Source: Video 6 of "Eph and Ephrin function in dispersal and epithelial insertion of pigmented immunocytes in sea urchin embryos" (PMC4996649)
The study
The authors ask what guides pigmented immunocytes, which leave the vegetal plate as mesenchyme, migrate and enter the ectoderm of Strongylocentrotus purpuratus embryos. They examine the receptor Sp-Eph and its ligand Sp-Efn.

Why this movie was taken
To view the surface membrane of dorsal ectodermal cells in a living embryo, without fixation. Eggs were injected with RNA encoding membrane GFP (GFP with a mammalian RAS C-terminal sequence that targets membranes); no knockdown or inhibitor is described for this movie. Green reports cell membranes; other cells of the embryo may also carry it. Single panel, confocal (Zeiss LSM 700), room at about 16°C. The basal surface of the ectoderm faces the blastocoel (the inner cavity) and the apical surface faces outside; the frames have no labels saying which side is which. The caption gives a 30 min sequence; the text gives 4 frames per min, which does not match 50 frames, so the frame interval is uncertain. Exact stage not stated; no clock or scale bar.

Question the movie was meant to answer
What does the membrane at the basal surface of dorsal ectodermal cells look like, and does it change over time?

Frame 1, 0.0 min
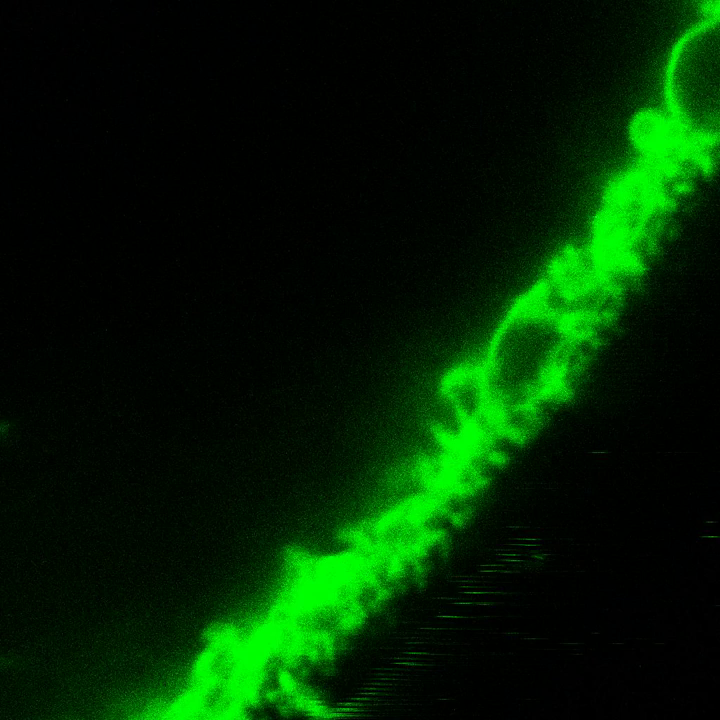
The dorsal ectoderm is a one-cell-thick epithelium separating seawater from the blastocoel, and its basal surface is what migrating pigmented immunocytes meet when they enter it. In sea urchin embryos each ectodermal cell normally bears a motile cilium and microvilli apically, is joined to its neighbours by apical junctions, and rests basally on a thin extracellular matrix. Membrane GFP, anchored through its RAS tail, outlines all these surfaces, so the movie can test whether the basal membrane is a smooth, static floor or an active one that might present guidance cues such as Sp-Efn.

The sheet is seen in cross-section. Short, broken streaks beyond one face are probably beating cilia caught line by line by the scanning laser, and that face carries a fine fringe resembling microvilli, so I take it as apical and the opposite face as blastocoelar. On this inferred basal side the cells already have an uneven surface, with rounded, bleb-like bulges, a looped protrusion and short pointed projections. Two larger, thinly outlined profiles with dim interiors could be rounded ectodermal cells, perhaps dividing, or inserted immunocytes; membrane label alone cannot tell. One frame cannot show whether the projections move.

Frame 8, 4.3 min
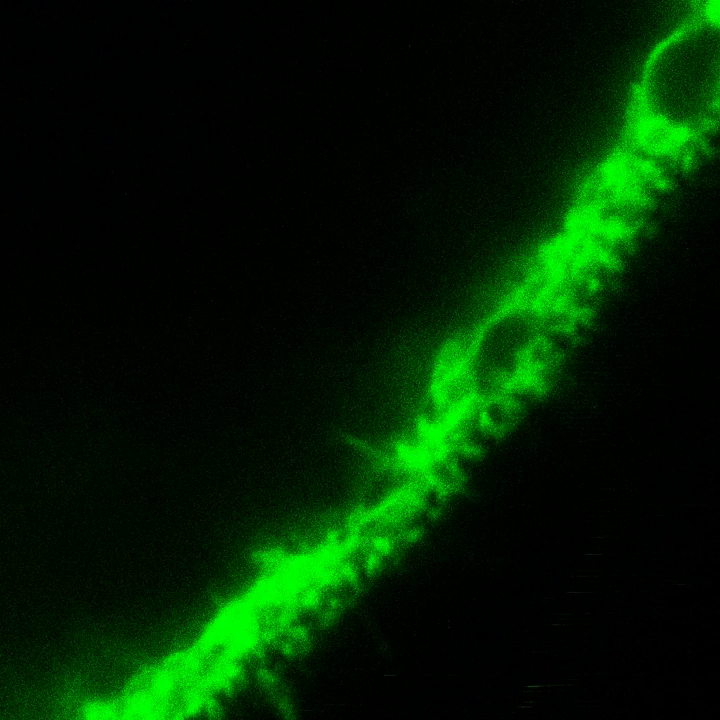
The dorsal ectodermal cells are actively remodelling their basal membrane. Between the central dim-centred profile and the next swelling along the sheet, a short stub appears at about 3.1 min and lengthens over the next two frames into a thin, filopodium-like process reaching into the blastocoel. Its growth suggests actin polymerising in a bundle that pushes the membrane outward, though actin is not labelled and a process tilting into the optical section could look similar. Farther along, a shorter spike stands out at 3.7 min and has nearly gone one frame later, so not every projection lasts. The open loop beside the central profile closes by about 1.2 to 1.8 min into a fuller lobe against the sheet. The rounded bulge near the upper profile persists until 3.7 min, then gives way to a flatter, pointed edge; because the embryo is drifting, some of this may be a change of plane.

On the opposite face, a faint, straight process remains visible for several frames, probably a cilium at rest, while the scan streaks become sparser. This strengthens the apical assignment. Both dim-centred profiles remain, with no visible division or migration.

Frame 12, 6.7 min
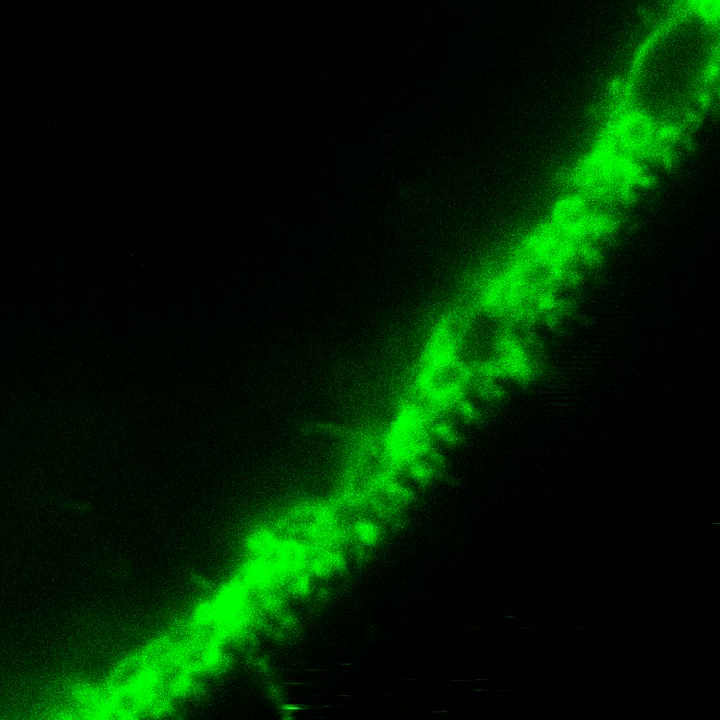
The basal membrane keeps remodelling, but at different rates from place to place. The thin process facing the blastocoel persists throughout, so it is a sustained protrusion, not a brief flicker. It swings to lie flatter and becomes gently curved, with a slightly longer visible length by 6.7 min. From 4.9 min a faint membrane veil becomes clearer at its base, spanning the gap to the next swelling. This may be a thin basal lamella carrying the filopodium, or a neighbouring cell's surface entering the plane as the embryo drifts. A short spike stands again on the swelling farther along by 6.1 min, near where one had come and gone earlier, either regrown or tilted back into the plane. A faint, detached strand in the blastocoel at 6.7 min could be an out-of-plane protrusion from ectoderm or mesenchyme.

The central dim-centred profile loses its smooth basal arc and narrows, through either a shape change or a shift in plane; no division is visible. On the opposite face, a process leads into ordered scan streaks, strongly supporting a beating cilium and the apical assignment.

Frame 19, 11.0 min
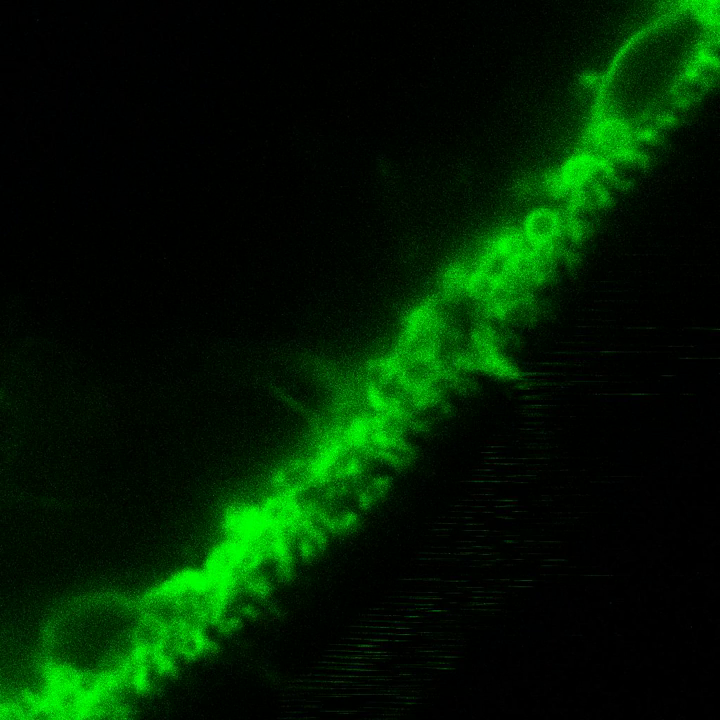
The basal membrane continues remodelling, and its projections have different lifetimes. The long filopodium-like process briefly looks forked near its tip at 7.3 min, then straightens and still reaches into the blastocoel at 11.0 min. Beside it, at a separate base on the sheet, a faint curved band begins to arch into the blastocoel from about 9.2 min, so a second protrusion is forming or entering the plane. By contrast, the short spike farther along shrinks after 8.6 min and is lost by the end, consistent with retraction or leaving the plane. A small pointed projection becomes distinct on the upper dim-centred profile from about 9.2 min. Such turnover probably reflects local actin assembly and disassembly, which this label cannot show.

A third dim-centred profile emerges at 8.0 min and bulges into the blastocoel by 8.6 min. It could be a large bleb, a rounded ectodermal cell or a mesenchymal cell against the sheet; drift through the plane could also reveal it this quickly.

Apically, the central cell tapers to a point from which a curved cilium is caught at 10.4 min, while scan streaks indicate beating at other times.

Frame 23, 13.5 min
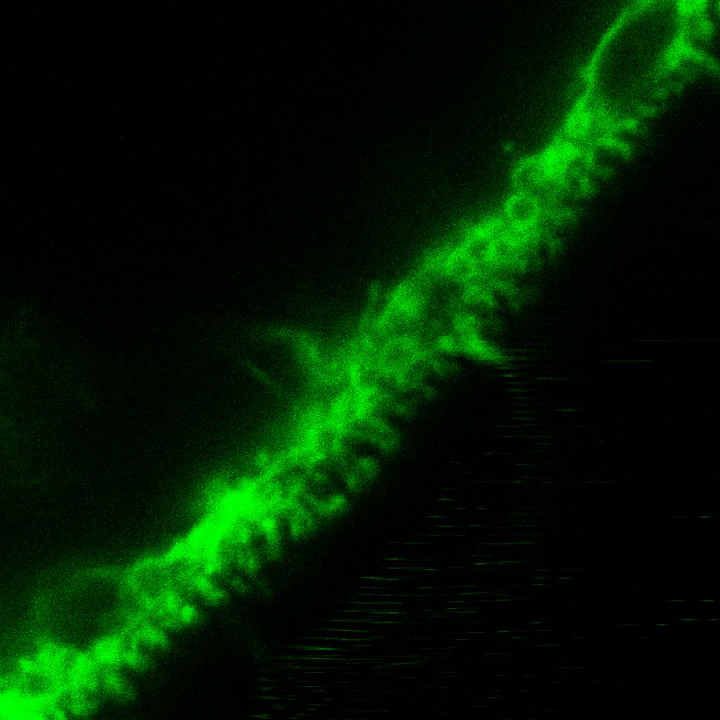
The basal membrane is losing some projections while others strengthen, so the turnover continues. The thin process reaching into the blastocoel persists, while the faint curved band beside it sharpens through 12.2 to 13.5 min into a distinct second process arching from the sheet. This may be the folded edge of a basal lamella or another filopodium coming fully into the plane. Farther toward the upper dim-centred profile, a fine spike first lies close against the sheet at about 11.6 min and stands more freely by 13.5 min, so a process can probably swing outward as well as lengthen. Conversely, that profile's pointed projection persists to 12.2 min, then shrinks to almost nothing, consistent with retraction or tilting out of plane.

Isolated puncta just off the basal face could be cross-sections of otherwise hidden filopodia, or shed vesicles. A small membrane-bound ring within the sheet persists, perhaps a large vesicle or an infolded membrane. The third dim-centred profile blurs but keeps about the same width, so it is leaving focus and not collapsing like a retracting bleb.

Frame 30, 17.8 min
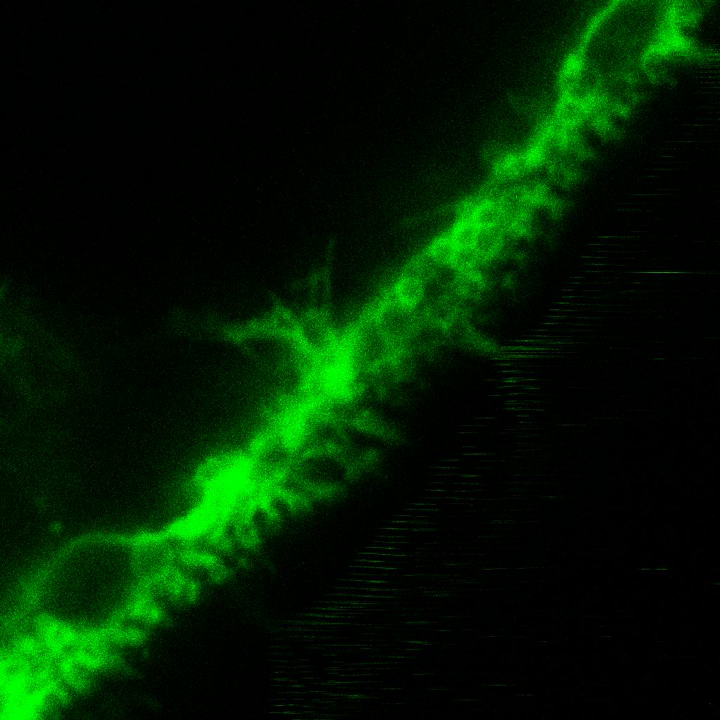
The basal membrane is elaborating its protrusions at one long-lived site, where simple processes give way to a branched cluster. At about 14.7 to 15.3 min the tips of the straight and the arched process come together in projection, enclosing a small gap, as if neighbouring protrusions touch or are ribs of one thin fold. The arched process is broader and branched by 15.9 min, and by 17.8 min it forms a thick, irregular arm reaching into the blastocoel, with several fine spikes standing beside it. This looks like a lamella carrying filopodia, probably through local actin assembly, although processes tilting into the plane could add apparent branches. The older straight process weakens but can still be traced at the end. Nearer the upper profile, another fine process leans out from the sheet at a shallow angle from about 14.7 min and stays to 17.8 min, so the activity is not confined to one site.

Farther down the sheet, the third dim-centred profile regains a sharp basal outline by 15.9 min, which fits drift through its middle better than new growth. The bulge beside it becomes more lobed, perhaps by blebbing. On the apical side, the surface opposite the protrusive site begins to dome outward, by about a third of the sheet's thickness at 17.8 min, while scan streaks show cilia still beating.

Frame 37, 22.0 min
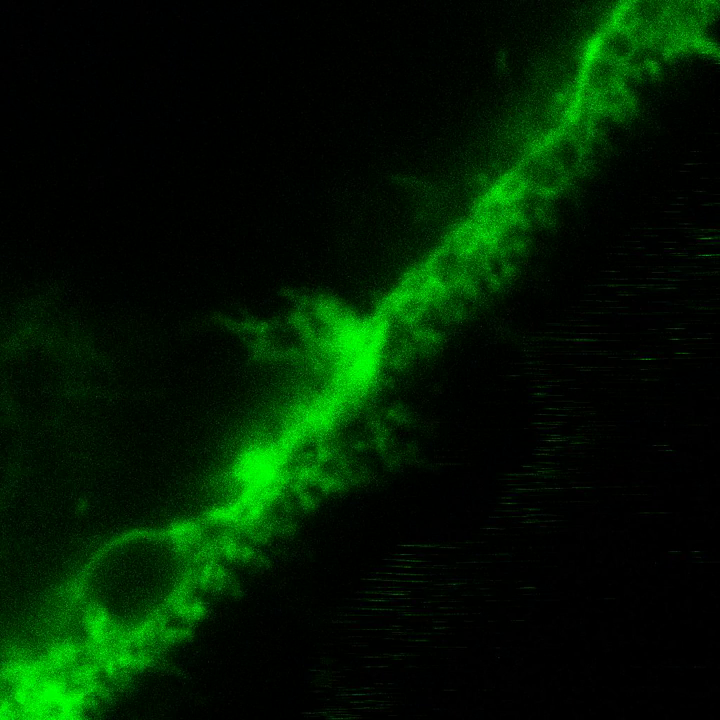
The dorsal ectoderm keeps its main protrusive site active but changes its form: the fine, upright filopodia seen at 17.8 min thin out to one by 19.6 to 20.2 min, and from 20.8 min a broader, ragged membrane fan with fingered edges takes their place. Local actin may be rebuilding spikes into a lamella, or the embryo's drift may be bringing a different slice of the same fan into the plane. The apical surface opposite this site domes farther outward, by nearly half the sheet's thickness at 22.0 min, so a cell here may be changing shape on both faces; a tilting section through a domed cell would look similar. The neighbouring lobed bulge meanwhile shrinks to a compact knob, as a retracting bleb would, though drift could contribute.

The lower dim-centred profile shows a sharper, nearly complete outline. With no division visible, a mitotic cell now seems less likely; it is probably a basally bulging cell body whose nucleus excludes the membrane marker, though an inserted immunocyte remains possible. The upper profile loses its dim interior by 22.0 min, probably by leaving the plane. The main basal edge there looks smooth, but faint strands and puncta hang just off it from 19.6 min, so thin processes probably lie slightly out of focus along this stretch too.

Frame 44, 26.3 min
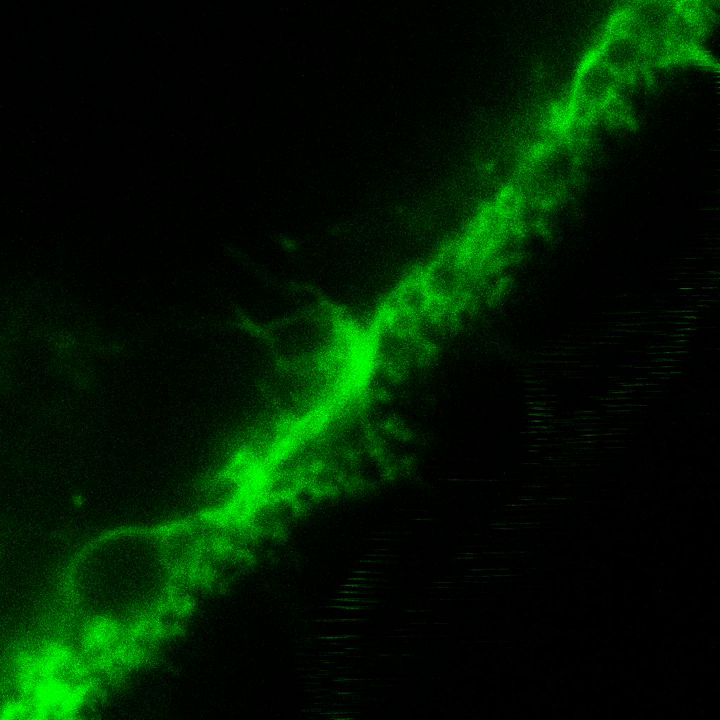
The main protrusive site on the basal membrane switches form again: the broad fan persists to about 23.3 min, then gives way by 24.5 to 25.1 min to slender processes. By 26.3 min these are forked, with faint membrane between some of them and a bright common base, and a separate long, straight process leans out beside them from 25.7 min. Loss of the sheet between its stiffer ribs would do this, probably as branched actin disassembles and bundles remain, although drift could be cutting the same fan differently. From about 24.5 min a very faint strand continues from the forked tip deep into the blastocoel, toward a blurred, membrane-labelled body that is probably a mesenchymal cell, so some processes here may reach farther than their bright parts suggest.

The neighbouring knob loses its round outline from about 24.5 min and ends ragged, with short points, so it did not simply retract like a finished bleb. Farther up, the basal edge turns bumpy, and a fine curved process near the upper profile is visible from about 23.3 to 25.1 min.

The apical dome opposite the main site persists and enlarges. The lower dim-centred profile remains undivided, and ordered apical streaks show cilia still beating, consistent with a living, active epithelium.

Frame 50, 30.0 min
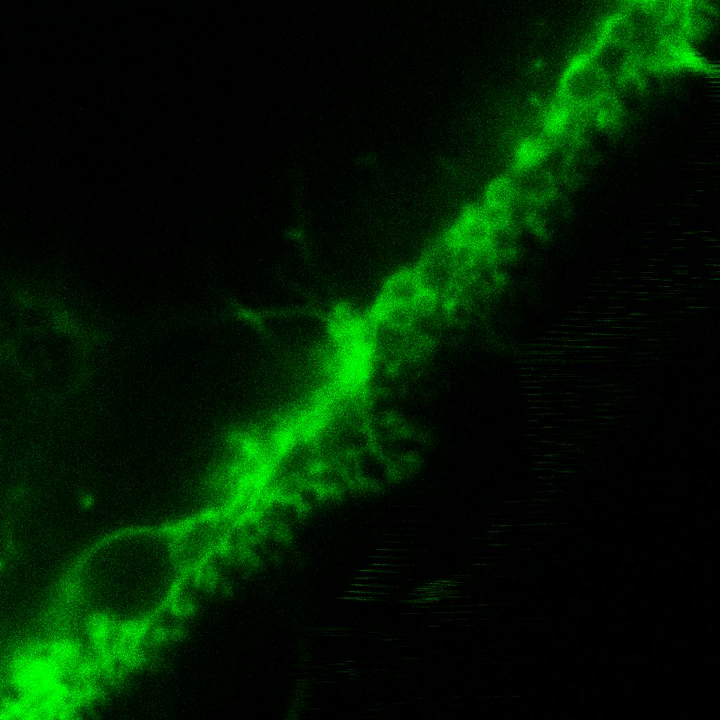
The main basal protrusive site is pruning its web while keeping a framework. The faint membrane between the ribs thins by about 27.6 min, leaving one slender process with a forked tip that persists to 30.0 min. Its base rounds into a compact lobe by 28.2 to 28.8 min, as fine, more upright processes become visible there, then partly fade. Turnover of actin bundles probably drives this, though drift can also move such thin processes through the plane.

A membrane-labelled body in the blastocoel, until now a blur, sharpens into a ring from about 27.6 min and is probably a mesenchymal cell. The very faint strand leading from the forked tip continues to its edge, most clearly at 29.4 min, so the ectoderm and this cell may be in contact. The movie cannot say which of them owns the strand, or whether the two meet or only overlap in the section.

The neighbouring ragged knob broadens again, and the edge farther up becomes a row of rounded bumps, perhaps small blebs. The apical dome opposite the main site now rises more than half the sheet's thickness. The lower dim-centred profile stays undivided, its identity unresolved.

Over 30 minutes, then, the inferred basal membrane is irregular and changing. Such projections could extend the reach of surface cues such as Sp-Efn, but this movie does not test that.

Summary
The dorsal ectoderm is a one-cell-thick epithelium whose apical side carries beating cilia and a microvillus-like fringe, while its inferred basal side faces the blastocoel and keeps reshaping. At 0.0 min that basal side bears bulges, a loop and short points. From about 3.1 min a filopodium-like process grows out; it can be traced to about 18 min and is joined from about 9 min by a curved second process at a neighbouring base. There a branched arm stands at 17.8 min, a ragged fan at 22.0 min and forked ribs at 26.3 min, ending at 30.0 min as one fork-tipped process beside a compact lobe. A very faint strand then leads from the fork to a ring-like, probably mesenchymal cell. Opposite this site the apical surface domes outward, from about a fifth of the sheet's thickness near 11 min to more than half by 30.0 min. Elsewhere, spikes and bulges come and go. Turnover of actin bundles and networks probably drives this: a companion Lifeact-GFP movie from the same study shows actin in similar thin basal processes. Actin is unlabelled here, and drift through the plane contributes. No division or immunocyte entry is visible. Times assume a 30 min sequence; a shorter frame interval would make every change proportionally faster.

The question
The membrane on the inferred basal side is irregular, with filopodium-like processes, fan-like sheets and rounded bumps, and it changes over minutes. The movie answers the question partly: clearly for irregular shape, and well for change, since a process lengthens over successive frames (3.1 to 4.3 min) and one site passes through several forms (13.5, 17.8, 22.0 and 30.0 min). Single-plane drift prevents reliable rates or lifetimes and makes some appearances and losses ambiguous. The basal side is inferred from cilia opposite, seen as scan streaks at 0.0, 13.5 and 30.0 min. Because other cells may carry the label, some projections could belong to mesenchyme. Guidance and Sp-Efn display are untested.

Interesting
1. One protrusive site outlasts its individual filopodia and fans (about 9 to 30.0 min), which could mean a local, stable actin-regulating domain. Its base stays at a nearly constant distance from the neighbouring ciliated cell's apical pole, which supports one site and not a chain of neighbours; confidence is moderate. The doming apical surface opposite suggests that a cell there changes shape on both faces. Mosaic membrane and actin labels in fast z-stacks would identify the owner cell; mild Arp2/3 or formin inhibition would test the fan and spike machinery.

2. A faint strand links the forked tip to a ring-like blastocoelar body (about 25 to 30.0 min). It could be a long ectodermal process, a mesenchymal filopodium, or an overlap of the two; confidence in true contact is low. Some isolated puncta off the basal face may be such processes cut across, or shed vesicles. Two-colour mosaic labelling in fast volumes would show who owns the strand, and tagged Sp-Efn whether it carries ligand.

3. Large dim-centred profiles bulge basally (upper profile at 0.0 to 13.5 min, lower from 8.0 to 30.0 min). They could be nucleus-containing ectodermal cell bodies or inserted immunocytes. An inserted immunocyte in a companion movie is also round and dim-centred but bears several fine basal processes, whereas these are mostly smooth; I favour ectodermal cells with low confidence. A nuclear marker, pigment in transmitted light and an immunocyte reporter would separate them.

